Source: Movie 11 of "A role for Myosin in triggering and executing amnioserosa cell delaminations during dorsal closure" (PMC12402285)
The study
The authors film living Drosophila embryos during dorsal closure, when the epidermal sheets move to the dorsal midline over the amnioserosa, an extra-embryonic tissue. They alter non-muscle Myosin activity and follow cells that leave the amnioserosa (delaminate).

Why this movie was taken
To make Myosin activity uneven across the tissue. The prd-GAL4 driver is active in alternate segments of the epidermis and in groups of amnioserosa cells. Green is ECad:GFP (cell outlines); red is NLS:mCherry, marking nuclei of driver-expressing cells. These cells also express a transgene: most likely MbsN300, which lowers Myosin activity; if this is legend Movie 12, ctMLCK, which raises it. Unmarked cells are the internal comparison. Dorsal view, single panel, probably a maximum projection of confocal sections. Printed clock -40 to 204 min, about 2 min per frame; 0 min is when the two posterior spiracles first meet dorsally. Scale bar 10 µm.

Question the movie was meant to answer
Do red-marked amnioserosa cells differ from unmarked neighbours in apical size or in how often they delaminate?

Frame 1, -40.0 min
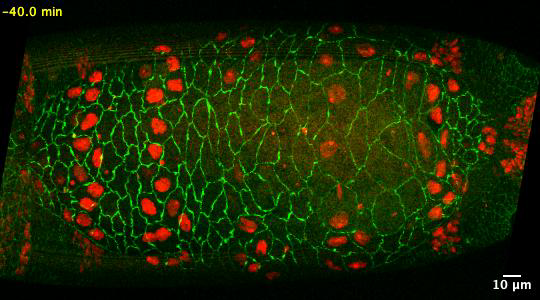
The amnioserosa, a single sheet of large, flat cells, still fills the broad dorsal opening between the epidermal flanks, so closure has far to go at 40 min before the spiracles meet. In dorsal closure generally, actomyosin pulses shrink amnioserosa apices while the epidermal leading edges advance, helped by actin cables and zippering at the canthi. A minority of amnioserosa cells delaminate early, losing their apical surface and dropping below the sheet as neighbours close over them.

Here prd-GAL4 makes Myosin activity a mosaic. NLS:mCherry marks large amnioserosa nuclei in bands near both ends, with scattered ones between, and crowded small nuclei in epidermal stripes. It identifies driver-expressing cells without measuring Myosin. The order of the paper's movies points to MbsN300, which lowers Myosin activity, so marked cells would be expected to contract less.

At present ECad:GFP outlines a largely continuous sheet whose cells vary widely in size. Many junctions are wavy, suggesting low tension along them, and some unmarked cells are stretched from flank to flank. Marked cells of the second anterior band already have larger apices than the unmarked cells touching them, with medians near 190 and 100 µm². Whole-tissue MbsN300 similarly starts with amnioserosa cells about twice the normal size (PMC3997421). Position still matters, because apices differ between regions regardless of marking.

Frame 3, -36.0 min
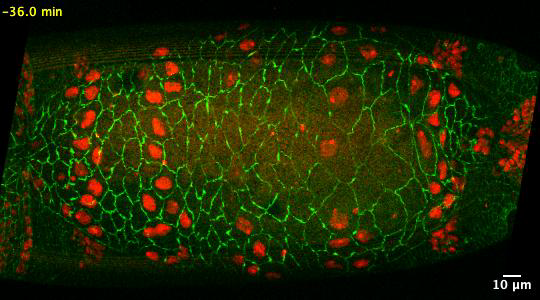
The amnioserosa cells are changing shape individually while the opening as a whole hardly narrows, as expected if contraction is still pulsatile and poorly coordinated. Over these 4 min, marked nuclei keep their order within the bands, while ECad-lined borders between them bend and straighten. Apical pulses in this tissue generally last a few minutes, so sampling every 2 min cannot separate a pulse from lasting constriction.

The clearest local change is among unmarked cells just behind the anterior marked band. There, borders around a bright junction draw into a star-like convergence. A neighbouring apex is probably contracting, perhaps beginning to delaminate, but it could re-expand; no completed exit is evident.

ECad outlines fade in the centre as background haze spreads forward, probably because the sampled depth has shifted relative to the sheet, so missing borders there are not lost cells. Nothing in these 4 min alters the larger apices of the second marked band, and no marked cell leaves.

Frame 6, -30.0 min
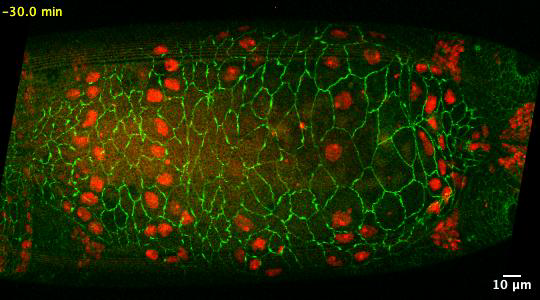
The amnioserosa is still remodelling cell by cell without visible net closure. Over these 6 min, unmarked cells between and behind the anterior marked bands bend and re-straighten their ECad borders, while marked nuclei hold their order and the lateral flanks barely advance. This fits pulsatile contraction in which one cell's shortening is absorbed by its neighbours.

The star-like convergence behind the anterior bands persists, with borders still meeting at a bright focus. That makes lasting constriction, perhaps an early delamination, more plausible than a single brief pulse, but no exit is resolved. Another persistent multicellular vertex lies beside the posterior marked band.

Large posterior cells, marked and unmarked, now have clearer, rounded outlines. The haze there has thinned while obscuring more of the anterior, so this is probably a change in sampled depth rather than new junctional ECad. One marked nucleus near the anterior lateral margin dims and blurs; it may be sinking, but depth could explain that too. Haze over the second marked band prevents a fresh size comparison there, while in the posterior half both kinds of cell are broad.

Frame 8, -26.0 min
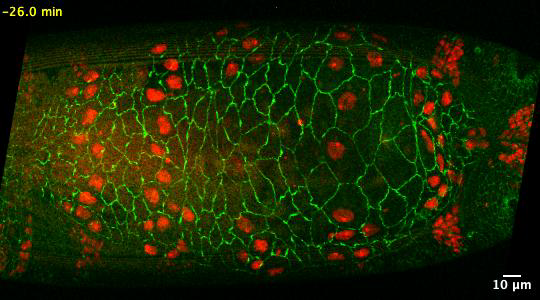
The unmarked cells just behind the anterior marked bands are still trading apical area without net closure, since the lateral flanks have hardly moved in 4 min. The star-like convergence there has loosened: its ECad borders now run more side by side into narrow apices elongated from flank to flank. That fits a contraction that has partly relaxed better than steady delamination, so my earlier lean toward an early exit is weakened.

Closer to the midline, borders between unmarked cells now pinch together into a near-single line beside the second marked band. An apex may be narrowing there, but thinning haze has also sharpened these junctions, so this needs to persist before it counts as constriction.

The large posterior cells, marked and unmarked alike, keep broad apices, and the multicellular vertex beside the posterior band holds. One small marked nucleus on the anterior flank looks fainter, perhaps sinking, but no border closes over it. No exit separates marked from unmarked cells.

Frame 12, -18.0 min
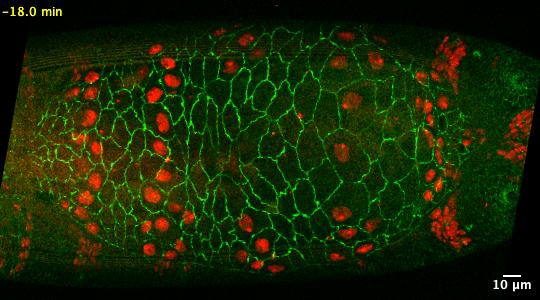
Some unmarked cells behind the second anterior marked band now seem to be holding a constriction rather than cycling through a pulse. Beside that band near the midline, the pinched ECad borders stay gathered at one focus for the whole 8 min. A second focus toward one flank also holds, with narrow, flank-to-flank apices fanning from it. Reading this region as mostly relaxed was therefore premature. Sustained medial actomyosin contraction would explain both, and either could precede delamination, but no apex has vanished. A marked cell in the same band also has ECad borders drawn close around its nucleus, so it is small, but most marked cells of the band keep apices near 200 µm², larger than the unmarked ones touching them.

The lateral flanks barely advance, but the posterior end is already moving. The two arms of the marked posterior epidermal stripe come about 9 µm nearer each other, and the marked amnioserosa nuclei between them crowd into a narrower line. The large marked nuclei farther forward drift backward by a few micrometres. Late germ-band retraction, drawing the sheet backward, together with epidermal convergence would explain both.

Those large nuclei also dim as the haze moves backward, which suggests a depth shift rather than sinking.

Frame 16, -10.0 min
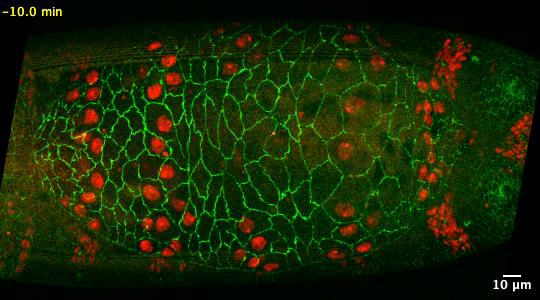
Amnioserosa cells are still redistributing apical area locally, while the lateral flanks barely advance over these 8 min. Behind the second marked band, ECad borders stay gathered at the vertex nearest the band and line up in a straighter run from flank to flank, suggesting tension along that axis. Some narrow unmarked apices fanning toward one flank look broader by -10 min, so calling them sustained constrictions was too strong; slow, partly reversible contraction fits better. No exit is resolved.

Within the band itself, neighbouring marked cells differ. Most keep broad, rounded apices near 200 µm², against roughly 130 µm² for the unmarked cells touching them, but one stays small, its ECad borders close to the nucleus and a small mCherry-positive body at its posterior edge. That body persists throughout and could be a nuclear fragment or engulfed debris, but does not show that the cell has delaminated.

Haze again veils the posterior cells, so their fading outlines cannot be scored as junction loss. Marking goes with larger apices in this band, but does not fix the size of each cell.

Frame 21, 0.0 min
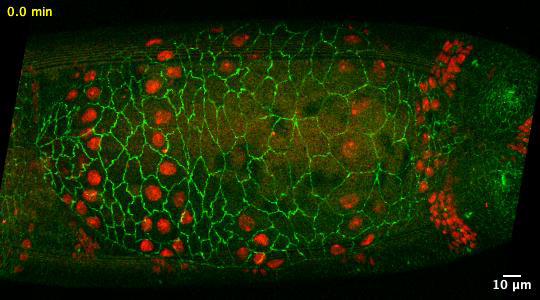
Two amnioserosa cells in the posterior half now lose their apices, making them better delamination candidates than the pulsing anterior cells. Near the centre, an apex without a marked nucleus, open at -10 min, narrows to a sliver by -6, and from -4 its neighbours' borders radiate from one bright ECad focus that still holds at 0. Closer to the large posterior marked nuclei, a second unmarked apex shrinks from about -8 and by -2 to 0 has closed to a short ECad line with borders spreading from it. Sustained contraction is the probable cause. Neighbours of a leaving cell may meet in a rosette, or along a new junction as this study's legends describe. No cell body is seen sinking, so reopening would still argue against exit.

A compact mCherry body about 3 µm across sits on the border of the central cell and fades around -2 min. It is too small for an intact amnioserosa nucleus, so engulfed debris or a fragment is likelier. Two candidates cannot establish a difference in frequency.

The neighbouring large marked cells keep broad, rounded apices, while the small anterior marked cell stays small. The lateral flanks still barely advance. Although 0 min marks the spiracles meeting, that contact is not resolved here, and most of the amnioserosa remains exposed.

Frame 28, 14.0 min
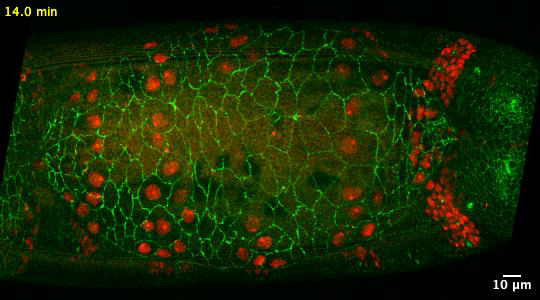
Posterior epidermal structures converge over these 14 min while the amnioserosa still mainly reshapes cell by cell. The two arms of the marked posterior stripe come about 8 µm nearer each other, and two ECad-rich structures behind it, probably the spiracles, move steadily closer, though contact is not seen. Small epidermal outlines also become clearer at the posterior canthus, but the lateral flanks barely move.

Within the amnioserosa, a new constriction forms between 4 and 8 min just behind the second marked band. ECad borders gather into a bright star that holds through 14 min, with no obvious mCherry nucleus at its centre. Local actomyosin contraction in an unmarked apex probably draws these borders together, although a cell exit is not resolved. The central focus has now held for about 20 min, strengthening it as a delamination candidate. The posterior one now looks like a line running flank to flank, and its apex has not reopened. A leaving cell can be replaced by a new junction instead of a rosette, so this still fits a completed exit.

The adjacent marked cells remain unequal: one broad, the next small with its mCherry-positive body. Haze spreading forward probably explains the small cell's dimmer nucleus.

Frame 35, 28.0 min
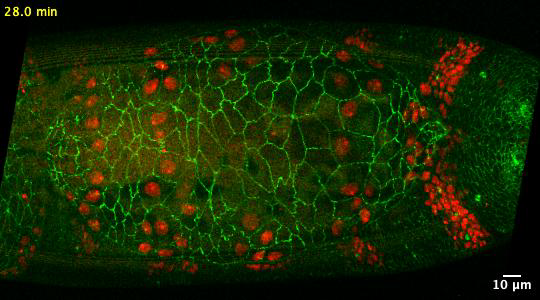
The amnioserosa still stores tension in individual shape changes while closure progresses mainly at the posterior end. There, a mesh of small ECad-rich outlines compacts, the arms of the marked stripe come about 7 µm nearer each other, and faint marked nuclei appear between them from about 24 min. Zippering would bring these cells together, but deeper nuclei coming into view could look similar. The lateral flanks only begin to approach.

Behind the second marked band, the bright star loosens and its borders run more directly between stretched cells, arguing for a reversible contraction rather than an exit. The central focus persists as a stable vertex between large apices, and the posterior closure line also holds. Neither apex has reopened in about 30 min, as expected once a cell has left.

In the second marked band, the small marked cell is now a delamination candidate. Its nucleus stays small while ECad borders draw in and cross it from about 22 min. Just anterior, between the marked bands, an unmarked apex narrows sharply from 20 to 28 min. Elsewhere, the large posterior marked cells stay broad and rounded, but large unmarked cells lie beside them, so marking does not predict size there.

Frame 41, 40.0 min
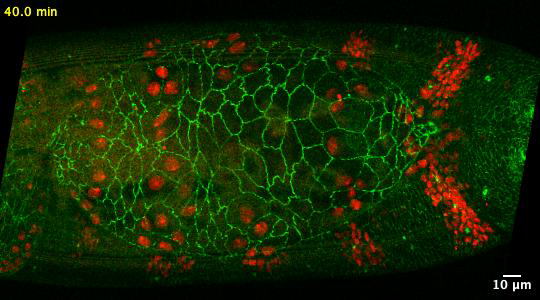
Closure continues at the posterior end, where the epidermis is drawing in and the opening tapers into a sharper wedge. One arm of the marked posterior stripe swings toward the midline while the ECad-rich mesh between the arms compacts, and marked amnioserosa nuclei beside that flank move inward with it. This coordinated shift favours real convergence over my depth-change alternative for the nuclei there; zippering, helped by amnioserosa contraction, is the probable cause. Apices nearest the canthus crowd into narrow profiles, whereas central cells stay broad around their persistent vertex.

Two cells near the second marked band now appear to leave. Between the marked bands, the unmarked apex that was narrowing closes by about 32 min, and many borders radiate from a focus that holds at 40. In the band, the small marked cell no longer has an outline of its own; its shrunken nucleus lies beneath the territory of a large marked neighbour. Sustained apical constriction would explain both, though neither cell body is seen below the sheet.

Beside the large marked cells on the opposite posterior flank, a compact mCherry body appears by 38 min and shifts by 40, so mobile or engulfed debris is likelier than a dying cell held in place. No closing rosette accompanies it.

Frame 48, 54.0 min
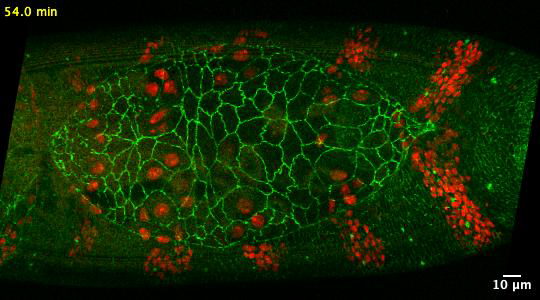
The small marked cell of the second band has probably delaminated. Its nucleus, already beneath a neighbour's apex, keeps a profile of 11-15 µm², about half that of the next marked nucleus, and between 50 and 54 min it breaks into small mCherry-positive pieces under the sheet. Exit followed by death would produce this. Just anterior, the unmarked rosette between the bands still holds, with many borders meeting at one focus. The neighbouring large marked cells keep broad apices, so marking does not impose one fate.

Near the posterior midline, another marked nucleus moves forward to a meeting point of ECad borders, and its profile falls from roughly 25 to 17 µm² by 54 min. It stays bright and its cell still has a broad apex behind it, so a nucleus displaced to the cell's edge is as likely as an exit.

The compact mCherry body on the opposite flank wanders outward, turns, and dims by 52 min, which fits mobile or engulfed debris.

At the posterior canthus, the ECad-rich mesh draws from an open ring into a narrow bundle by 48 min as the stripe arms approach, consistent with continued zippering. The lateral flanks advance by roughly 9 µm together, the first clear sign of wider closure.

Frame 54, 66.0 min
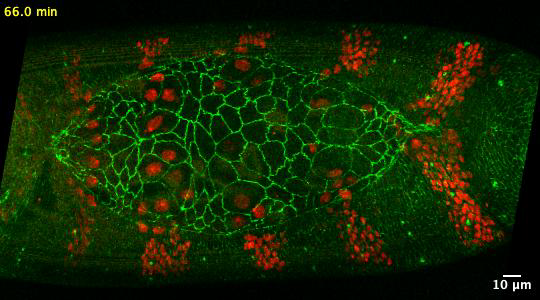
The opening now narrows from both sides: both flanks move inward, together by roughly 12 µm, while both canthi sharpen. The posterior ECad seam lengthens forward, showing zippering, and the anterior mesh collapses from a rounded end into a point. The earlier sequence of local reshaping without net closure has given way to sheet-wide contraction.

Behind the second marked band, many unmarked cells that were stretched from flank to flank become more polygonal, and their wavy borders straighten. Contraction that is no longer fully absorbed by neighbours, with removal of surplus junction, probably explains this. Anterior to the band, the unmarked rosette still gathers many borders at one focus.

The pieces of the small marked nucleus in the second band fade by about 60 min while neighbours share its place without a gap, completing the sequence expected of an exit. The posterior marked nucleus instead persists, small and bright, and drifts forward as its ECad focus fades, so I trust delamination there less. Near one flank, an ECad focus brightens beside another marked nucleus, possibly a new constriction.

The size difference in the second band has widened: marked cells keep apices near 210 µm², while the unmarked cells touching them are near 65 µm². Weaker contraction in marked cells would explain this.

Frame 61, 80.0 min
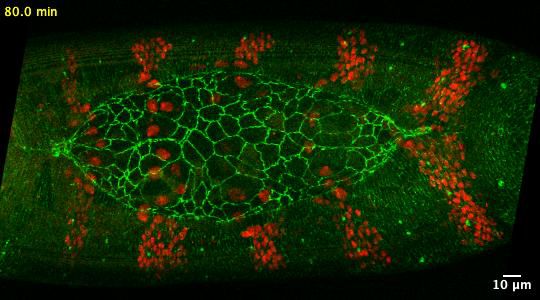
The amnioserosa and epidermis now keep closing together. The lateral flanks approach by roughly another 18 µm, about 1.3 µm/min, with no obvious pause, while the opening shortens little. Sheet contraction and leading-edge advance therefore probably outpace zippering. The anterior canthus still compacts into a bright ECad knot, consistent with some zippering there. Central unmarked apices shrink and become compact polygons with straighter borders, although a few narrow apices remain squeezed between them.

In the second marked band, one marked cell becomes a new delamination candidate. ECad borders near its nucleus shift until, from about 76 min, one crosses it, and by 80 min the nucleus is dimmer beneath the junctions. Apical constriction with the nucleus sinking would explain this, but the nucleus may simply have slid beneath a neighbour's apex, and no rosette closes. The marked nucleus near one flank with overlapping ECad persists without resolving, so that constriction remains unproven. The other marked cells of the band keep apices several times larger than the unmarked ones touching them, so most are failing to shrink with the sheet rather than leaving it.

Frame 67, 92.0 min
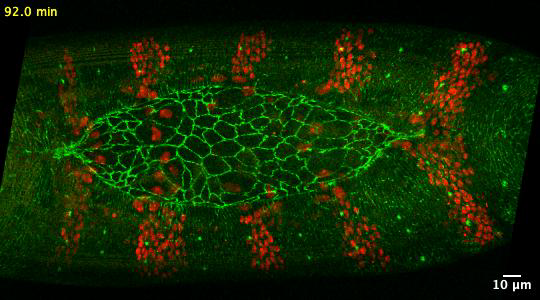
The second anterior marked band gives another strong candidate for a marked amnioserosa cell delaminating. Of two marked nuclei side by side near one flank, the more anterior shrinks from about 84 min as an ECad focus forms over it, leaving only a dim remnant by 92 min, while its partner stays large and bright. Apical constriction with the nucleus sinking is the probable cause. The partner shares the depth and flank, so a focus shift explains this poorly, but death and fragmentation of the nucleus is possible. The marked cell I suspected at 80 min keeps its nucleus throughout, so sliding beneath a neighbour's apex now seems likelier.

Closure stays steady: the flanks approach by about another 16 µm, and the opening shortens by roughly 10 µm as both canthi advance. Central unmarked apices shrink further, while several marked cells remain broad. The different fates of adjacent marked cells show that marking alone does not determine exit; relative frequency remains unresolved.

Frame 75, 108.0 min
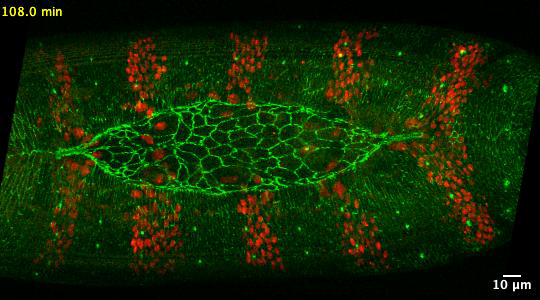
The contracting amnioserosa and advancing epidermis continue the steady closure: the flanks come about another 14 µm closer over 16 min, near 0.9 µm/min. The opening also loses about 15 µm of length as both canthi sharpen, and the anterior ECad knot draws out into a seam, so zippering is now gaining on the earlier, mainly lateral closure. Central unmarked cells shorten mainly along the flank-to-flank axis and keep their neighbour contacts, as expected if the sheet shrinks without mass cell loss.

In the second marked band, the remnant I suspected at 92 min is no longer distinct by about 98, while its partner keeps a broad apex. That supports an exit, although the advancing flank could have covered it. Near the posterior midline, the marked nucleus that drifted forward earlier has stayed small, and it shrinks further beneath an ECad focus that is bright from about 96 to 108 min. It is a delamination candidate again, unless the nucleus is only fragmenting.

Marked cells of the second band keep broad apices, near 200 µm² at about 98 min, beside unmarked neighbours near 50 µm². Weaker contraction could explain that. Region could contribute, but the contrast has grown in place while the unmarked cells shrank.

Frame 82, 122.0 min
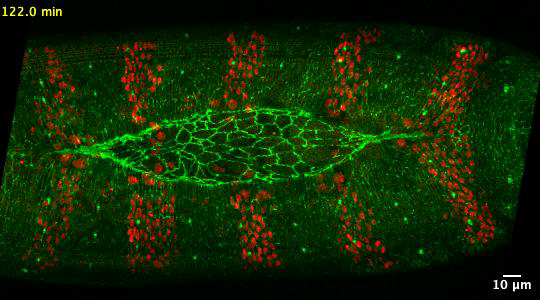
Zippering now outpaces flank advance, so the opening closes from its ends as well as its sides. The flanks approach by roughly 11 µm over 14 min, a little slower than before, while the opening shortens by nearly 20 µm as both canthi move inward and ECad-rich seams lengthen behind them. At the anterior end, small unmarked apices are squeezed into a dense ECad wedge. Most are probably compressed or covered by the meeting epidermis, so their disappearance there should not be counted as delamination.

In the second marked band, the two nuclei nearest the midline shrink and dim from about 112 min to small remnants by 122, while the more lateral ones stay larger. Paired delamination is possible, but no rosette closes and local ECad borders are faint, so sinking of the midline sheet could look the same.

The posterior midline candidate loses its ECad focus by about 112 min, and its mCherry body then slides backward by over 10 µm and dims by about 120. A remnant carried beneath the sheet would move like this, so an exit remains plausible, but another marked nucleus close by fades too, and haze prevents a choice. Large marked nuclei beside the leading edges probably belong to amnioserosa cells being covered, another confound for comparing exit rates.

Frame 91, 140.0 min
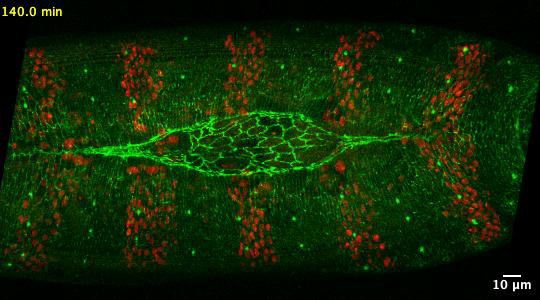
Zippering now dominates closure. The opening loses roughly 32 µm of length in 18 min as both canthi advance and ECad-rich seams extend behind them, while the flanks come only about 7 µm closer, slower than before. As the edges meet near each canthus, epidermal adhesion probably locks in amnioserosa shortening. Both canthi narrow into long wedges, where compressed or covered apices cannot be scored as exits.

In the second marked band, the large nucleus near one flank persists beside sparse ECad outlines, with a sharp transition to compact unmarked polygons. By 134 min a broad, dim mCherry profile sits beside it, so the paired delamination I suggested at 122 min looks less likely than nuclei shifting in depth.

Farther back, another marked cell seems to keep a broad apex, drawn out along the body axis, while its nucleus dims. Dimming alone is therefore poor evidence of exit. Persistent broad marked apices fit weaker contraction, as expected for MbsN300, though region remains a partial confound.

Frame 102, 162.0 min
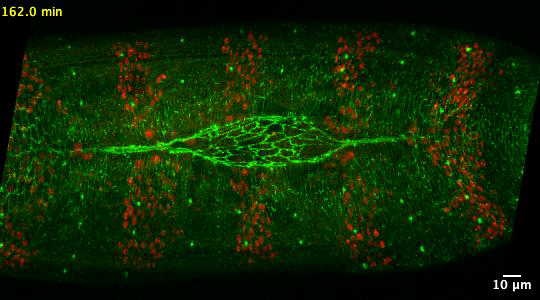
Zippering continues but has become one-sided and slower: the anterior canthus moves back roughly 15 µm in 22 min and its ECad-rich seam lengthens past the second marked stripe, while the posterior canthus hardly moves. The flanks come only about 7 µm closer, so the rapid closure from both ends described at 140 min did not last. Marked epidermal stripes now face each other across the anterior seam, consistent with segment matching, although cell-to-cell contact is not resolved.

The unmarked amnioserosa cells are flattened into narrow apices drawn out along the body axis, but still keep a connected ECad network. Contraction and the advancing flanks probably both compress them.

The last clear marked cell in the second band keeps its nucleus in a sparsely outlined apex until the anterior wedge reaches it. The nucleus then dims and flattens without a rosette closing over it, so being squeezed or covered by zippering is likelier than delamination. Late marked losses here therefore should not be scored as exits.

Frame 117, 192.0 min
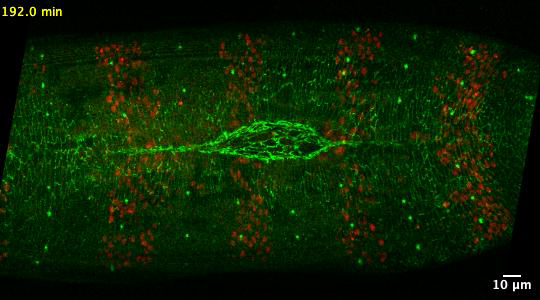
Zippering has resumed at both ends. The anterior canthus moves back by roughly 20 µm and the posterior one forward by roughly 10 µm in 30 min, so the one-sidedness I described at 162 min was temporary. The flanks come only about 5 µm closer. The anterior marked epidermal stripe shifts slightly forward, opposite to its canthus, so whole-embryo drift does not explain this.

Behind the anterior canthus, the thick double ECad line thins into a fainter, straighter seam. Adhesion between the flanks, with removal of trapped amnioserosa apices, probably produces this, although covered tissue sinking deeper would also dim it.

The remaining unmarked amnioserosa cells pack into narrower apices without an obvious rosette. A large marked nucleus beside the anterior seam gradually fades, which fits a covered amnioserosa cell sinking or dying better than a scorable delamination. No clearly marked cell with a resolvable apex remains in the opening, so this late phase cannot compare apical size or exit rate.

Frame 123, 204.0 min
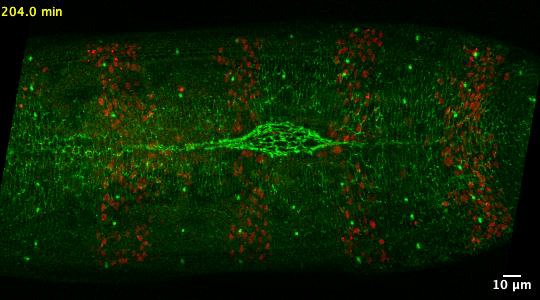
Zippering is one-sided again as the movie ends: the anterior canthus moves back by roughly 14 µm in 12 min, reaching the level of the next marked epidermal stripe, while the posterior canthus barely moves. The flanks come only about 5 µm closer. Adhesion between the epidermal edges is therefore probably advancing mainly from the front. Behind it, the ECad seam becomes broken and patchy, as expected if covered amnioserosa is removed or sinks out of the sampled depth.

The remaining amnioserosa cells keep a connected mesh of small apices. One exception, beside the posterior canthus, holds a broad apex that rounds up by about 196 min and then shrinks, most clearly by 204. It may be contracting late, but a small gap in the sheet could look similar. No nucleus identifies it as marked, and no rosette closes it.

Closure is unfinished. Marked cells of the second band kept larger apices than their unmarked neighbours for as long as they could be outlined, while a few individual marked cells left. A difference in delamination frequency cannot be established here.

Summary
The amnioserosa and epidermis close the dorsal opening together: actomyosin generally shrinks amnioserosa apices while the epidermal edges advance and zip at the canthi. From -40 to about 14 min the lateral flanks hardly move. ECad borders bend, gather and relax, so neighbours probably absorb each cell's shortening. Meanwhile posterior marked nuclei drift backward by about 15 µm until about 0 min, probably in late germ-band retraction, and the arms of the posterior epidermal stripe already converge. Net narrowing starts at about 20–30 min and becomes sheet-wide by 54–66 min; the flanks approach at about 1.3 µm/min from 66 to 92 min, then slow. Zippering matches flank advance by 108 min and is fastest at 122–140 min. The opening is still unclosed at 204 min, whereas the driver control movie of the same study has closed by 138 min. Weaker Myosin may slow closure, but this compares single embryos.

The sheet keeps a connected junctional network throughout. Some ECad stars relax, but three unmarked apices close without reopening (two by 0 min, one by about 32). Two marked cells of the second band probably leave: one loses its outline from 22 min and its nucleus breaks up at 50–60 min; another shrinks beneath an ECad focus at 84–92 min.

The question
The movie answers for size in one region and not for delamination frequency. In the second marked band, marked apices stay near 190–260 µm², while adjacent unmarked ones fall from about 100 µm² at -40 min to about 65 at 66 and 50 at 98. The ratio rises from about 1.9 to 3–4; the same measure gives about 0.8–1.4 in the control and near 1 in the ctMLCK mosaic. Farther back the difference is weak. The paper's file order identifies this embryo as MbsN300, and whole-tissue MbsN300 also starts with apices about twice normal size (PMC3997421). So the probable reading is that marked cells contract less than their neighbours, partly confounded by region. At 54 and 92 min a leaving marked cell lies beside one that stays broad, so marking does not fix fate. Candidates are few, haze hides others, and from about 122 min zippering covers marked cells. A rate needs cell-by-cell tracking in several embryos.

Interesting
1. The anterior canthus travels farther than the posterior one after 108 min (roughly 85 versus 30 µm by 204 min). Zippering or resistance may differ between ends, or mounting may contribute. I am confident of the asymmetry here, not of its cause. Comparing driver-free siblings and cutting each canthus by laser would test it.

2. The epidermal leading edge stays fairly smooth at 108 min where marked stripes meet unmarked segments. A supracellular cable may average out uneven Myosin activity, or the transgene may act weakly there. Confidence is low to moderate. Imaging tagged Myosin and measuring recoil after cuts inside and between stripes would separate these.

3. Bright ECad:GFP spots become prominent in the epidermis, visible at 54 and 108 min and, by 204 min, in roughly repeated positions on both flanks. The control embryo shows them too, so they are not an effect of altered Myosin. They may be developing sensory organs, although hemocytes or debris are possible. I am fairly confident of the pattern and unsure of identity. Tracking the spots and staining for Cut or Futsch (22C10) would test this.

